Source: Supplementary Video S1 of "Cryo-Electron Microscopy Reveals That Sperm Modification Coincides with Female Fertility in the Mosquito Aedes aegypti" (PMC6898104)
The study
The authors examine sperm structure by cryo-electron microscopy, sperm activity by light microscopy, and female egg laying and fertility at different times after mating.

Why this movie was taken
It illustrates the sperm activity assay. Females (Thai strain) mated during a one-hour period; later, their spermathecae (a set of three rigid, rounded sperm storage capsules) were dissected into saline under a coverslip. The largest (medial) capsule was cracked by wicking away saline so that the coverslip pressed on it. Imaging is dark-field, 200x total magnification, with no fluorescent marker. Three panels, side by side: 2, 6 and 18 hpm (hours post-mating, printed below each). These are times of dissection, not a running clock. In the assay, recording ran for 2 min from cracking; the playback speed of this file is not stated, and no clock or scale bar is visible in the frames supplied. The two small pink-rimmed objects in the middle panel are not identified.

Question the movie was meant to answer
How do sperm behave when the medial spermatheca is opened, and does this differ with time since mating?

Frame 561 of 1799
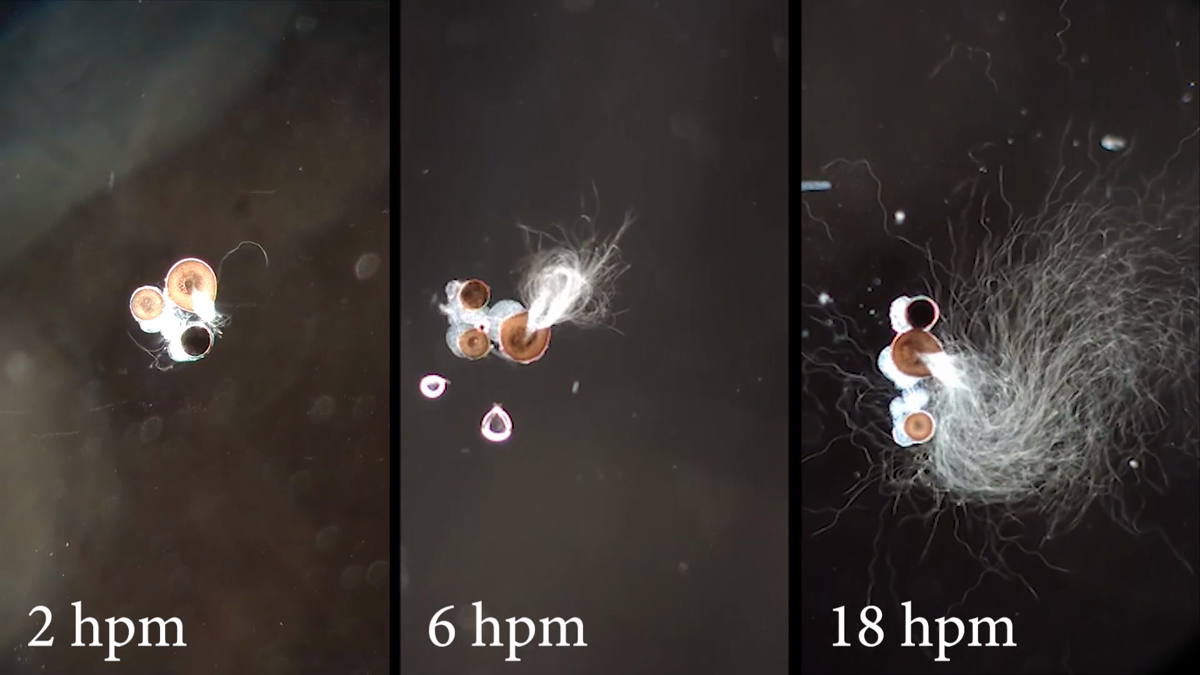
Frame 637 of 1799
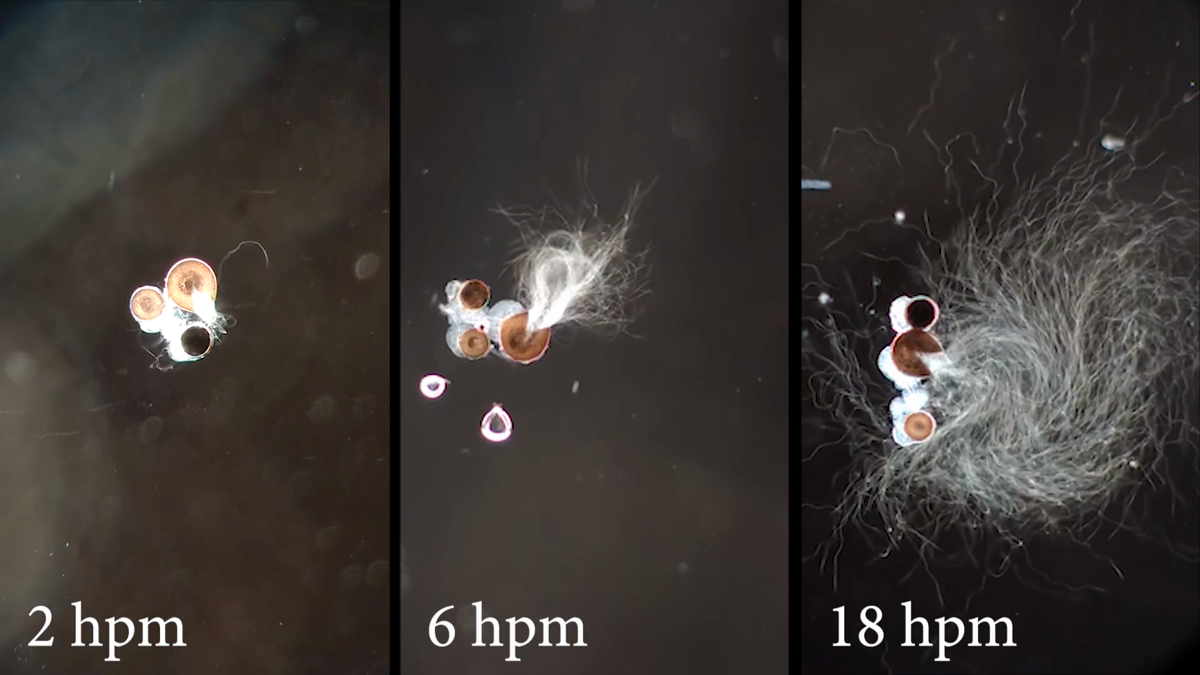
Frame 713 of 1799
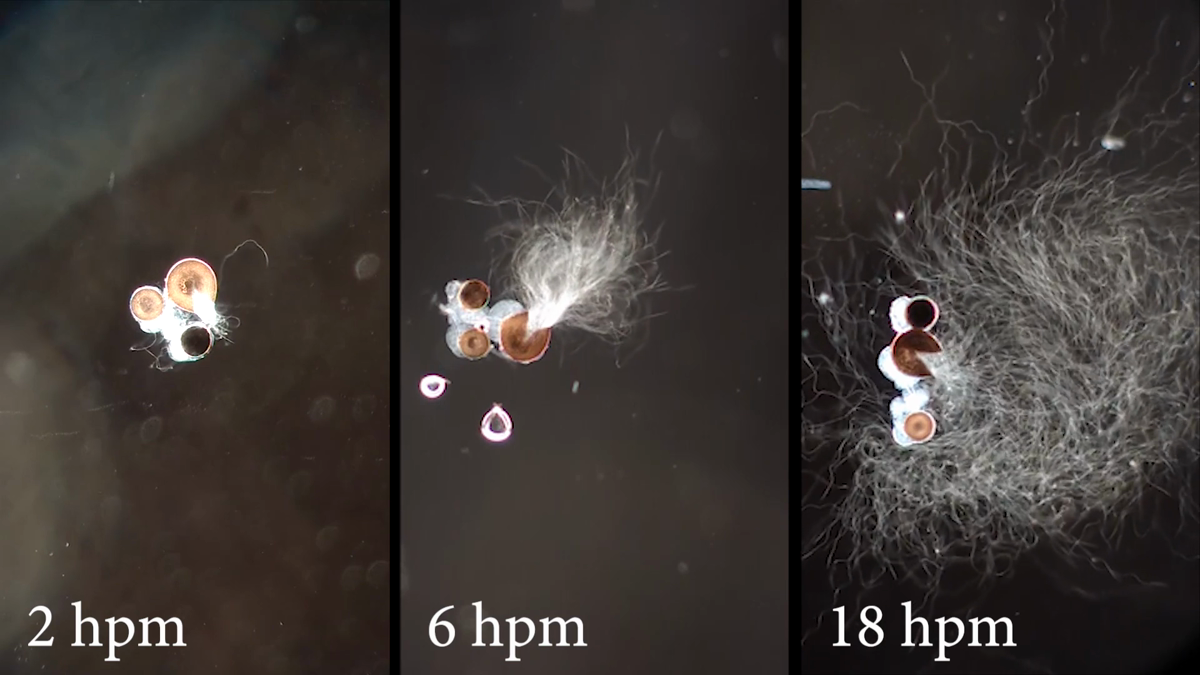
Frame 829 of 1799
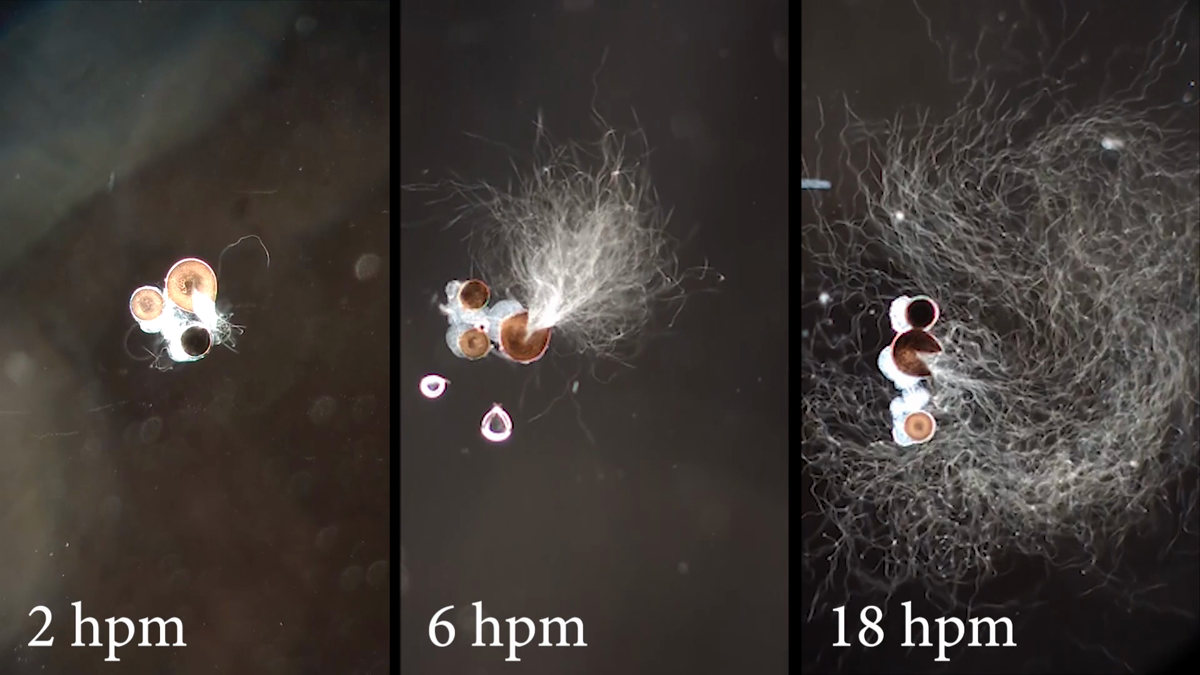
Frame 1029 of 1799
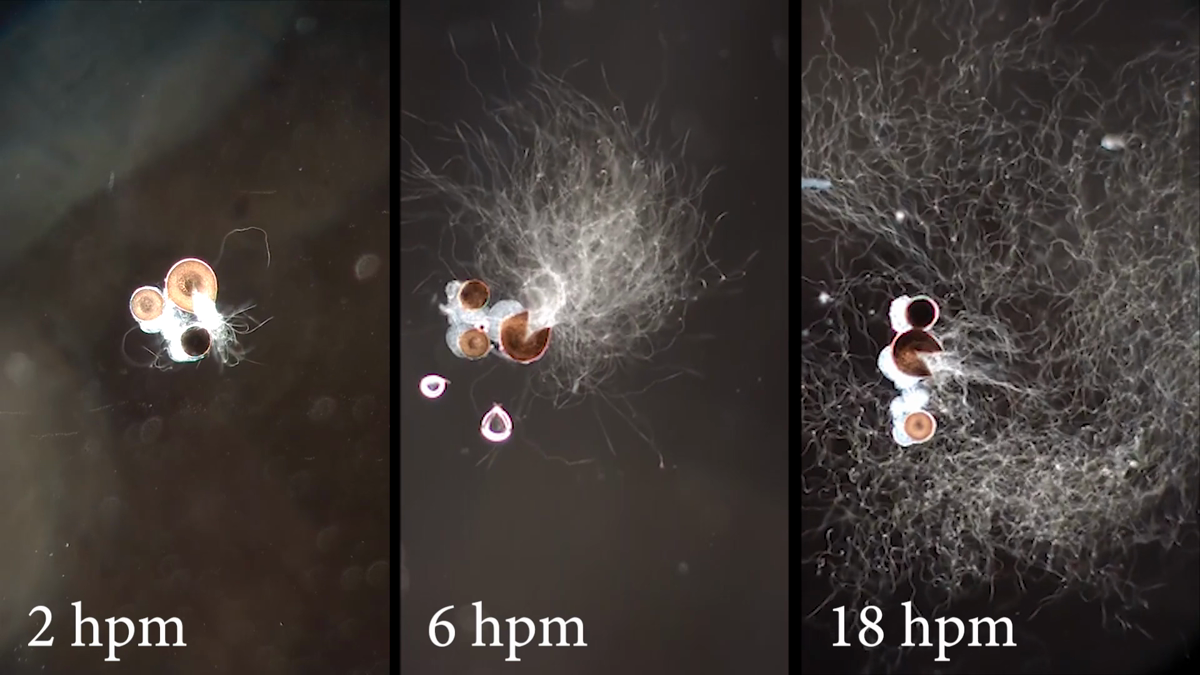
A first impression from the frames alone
The least dispersed sperm loosen at an accelerating pace long after cracking. Seen: the fringe is small until about 700, then grows steadily to surround the dark lateral by 1797, with ends that recurl, while the capsule still glows. The earlier notes measured a nearly constant proportional growth. Inference: saline may gradually activate sperm or dilute a binding or inhibiting factor, or each loosened sperm may help free its neighbours. Slow pressure creep is an alternative. If growth feeds on itself, young stored sperm are delayed rather than incapable.

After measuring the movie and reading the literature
Young stored sperm spill out faster and faster
In the one 2-hour female filmed, a cracked mosquito sperm capsule pushes out a dense sperm plug whose loose, beating fringe grows about ten-fold at a roughly steady proportional rate; the growing plug explains much of the speed-up, and the cause of the rest is unknown.

The decisive tests are missing: no motility inhibitor, no pressure-free opening, and a single 2 hpm female (1 of 1). What follows is a confirmed observation with an unresolved cause.

Seen. The cracked medial capsule does not release a cloud; it exposes a solid white plug with a small beating fringe. Fringe area rises from 630 px at frame 505 to 6749 px at 1729, and its linear rate climbs about eleven-fold between the first and last windows. The proportional rate is roughly constant, 1.4-2.6 per 1000 frames over most windows and settings, with one short window at 4.3. The growth survives correction for falling image brightness, and the late frame jumps are mostly exposure steps. No special onset at frame 700 is needed.

The first reader did not separate the plug. It emerges through a crack of about 21 px, widens, and speeds up. Fringe area is about proportional to plug area (exponent 0.98-1.11), so a good part of the acceleration goes with more sperm mass being outside. But it does not explain everything: growth rate per unit plug area still rises 1.8-2.3-fold, and integrated plug area fits worse (R2 0.981-0.989) than an exponential (0.998-0.999) at the matching threshold. A length-squared model does about as well as the exponential, slightly worse after exposure correction.

Untested. The remainder could be sperm lengthening as they emerge, gradual activation, mutual loosening, or pressure. Activation has mixed evidence. Threads outside already move at frames 196-301, and fringe decorrelation has no lasting rise. Yet the one long-lived upper-right thread sweeps about 2.5 times more area at 883-1400 than at 358-670; a longer free end could do the same. Pressure creep is visible but small and near-linear: up to 1.75 px for dust and about 1.3 px for the crack-side rim, against about 41 px of plug advance. Vertical settling is invisible.

At 6 hpm, growth is faster but its proportional rate falls through most of the movie, so one shared law at two speeds is not supported.

The source paper says that 2 hpm sperm in this video are moderately motile, disorganized and unable to escape, and proposes a tangled mass that later disentangles. Fig. 3a shows a fringe growing by 60-120 s. 'Delayed rather than incapable' is thus close to print. New here are only the growth curve within a recording and its partial link to plug extrusion, in one female: a modest addition, not a mechanism.

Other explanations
1. Gradual activation by saline or loss of an inhibitor (about 20%, raised after recheck). For: the lone upper-right thread sweeps 1.6 times its own area per 105 frames at 358-670 and about 4 times at 883-1400, while its visible length stays near 157-201 px to about 1300; fringe decorrelation rises from 0.066 to 0.126 between 550-700 and 1000-1200. Against: decorrelation falls back to 0.085 by 1500-1800, the thread's lag-1 correlation shows no trend (0.56-0.88) and its sweep falls to 2.5-3.0 at the end, the lower-left threads go up and down, and threads already move at 196-301. Wider sweep can also come from a longer free end. One thread only.
2. Self-feeding loosening (about 15%). For: near-constant proportional growth, and rising yield per plug area. Against: a cubic fits slightly better than an exponential (0.9989 vs 0.9977); length-squared exposure fits about equally; ten-fold growth without saturation cannot separate them.
3. Pressure creep (about 15%, as driver of the plug). For: dust drifts 0.45-1.75 px and the crack-side rim moves about 1.2-1.4 px outward. Against: this is near-linear, while the plug advances about 41 px and speeds up; other rim positions move 0.8 px or less. Vertical lowering cannot be seen.
4. Exposure, focus or repeated frames: rejected as the cause.

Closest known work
Nearest: PMC6898104 (source, opened). Same video, same delayed partial escape, same tangled-mass idea. Left as new: the growth curve inside one recording, the extruding plug, and the partial match between them, in one female.
PMC9934393 (Culex sperm proteome, passages opened): cites kinase-dependent activation of sperm motility; bears on rival 1, no stored-sperm release kinetics in those passages. PMC7484758 and PMC13264323 (Ae. aegypti spermathecal transcriptomes, passages opened): spermathecal secretions and sperm function, no release kinetics found. PMC3827318 (Ae. albopictus, passages opened): motile sperm in the bursa and transfer to spermathecae, no capsule cracking found. The Sciara coprophila study cited for similar disentangling (the source's ref. 45) did not appear in the search and was not read.

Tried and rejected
Exposure drift as the source of growth. Repeated frames; late jumps are mostly exposure steps. An abrupt coverslip movement: the only large displacement is at cracking. A single proportional law for 2 and 6 hpm: dropped, because the 6 hpm slope falls through most of the movie. My first statement that outside sperm never become more active: withdrawn after equal-window measurement. Steady plug advance: withdrawn, it speeds up. A check returned nothing and was replaced by a check. Rim positions at 140 and 165 degrees and one debris window invaded by sperm were ignored. Searches gave no paper on release kinetics.

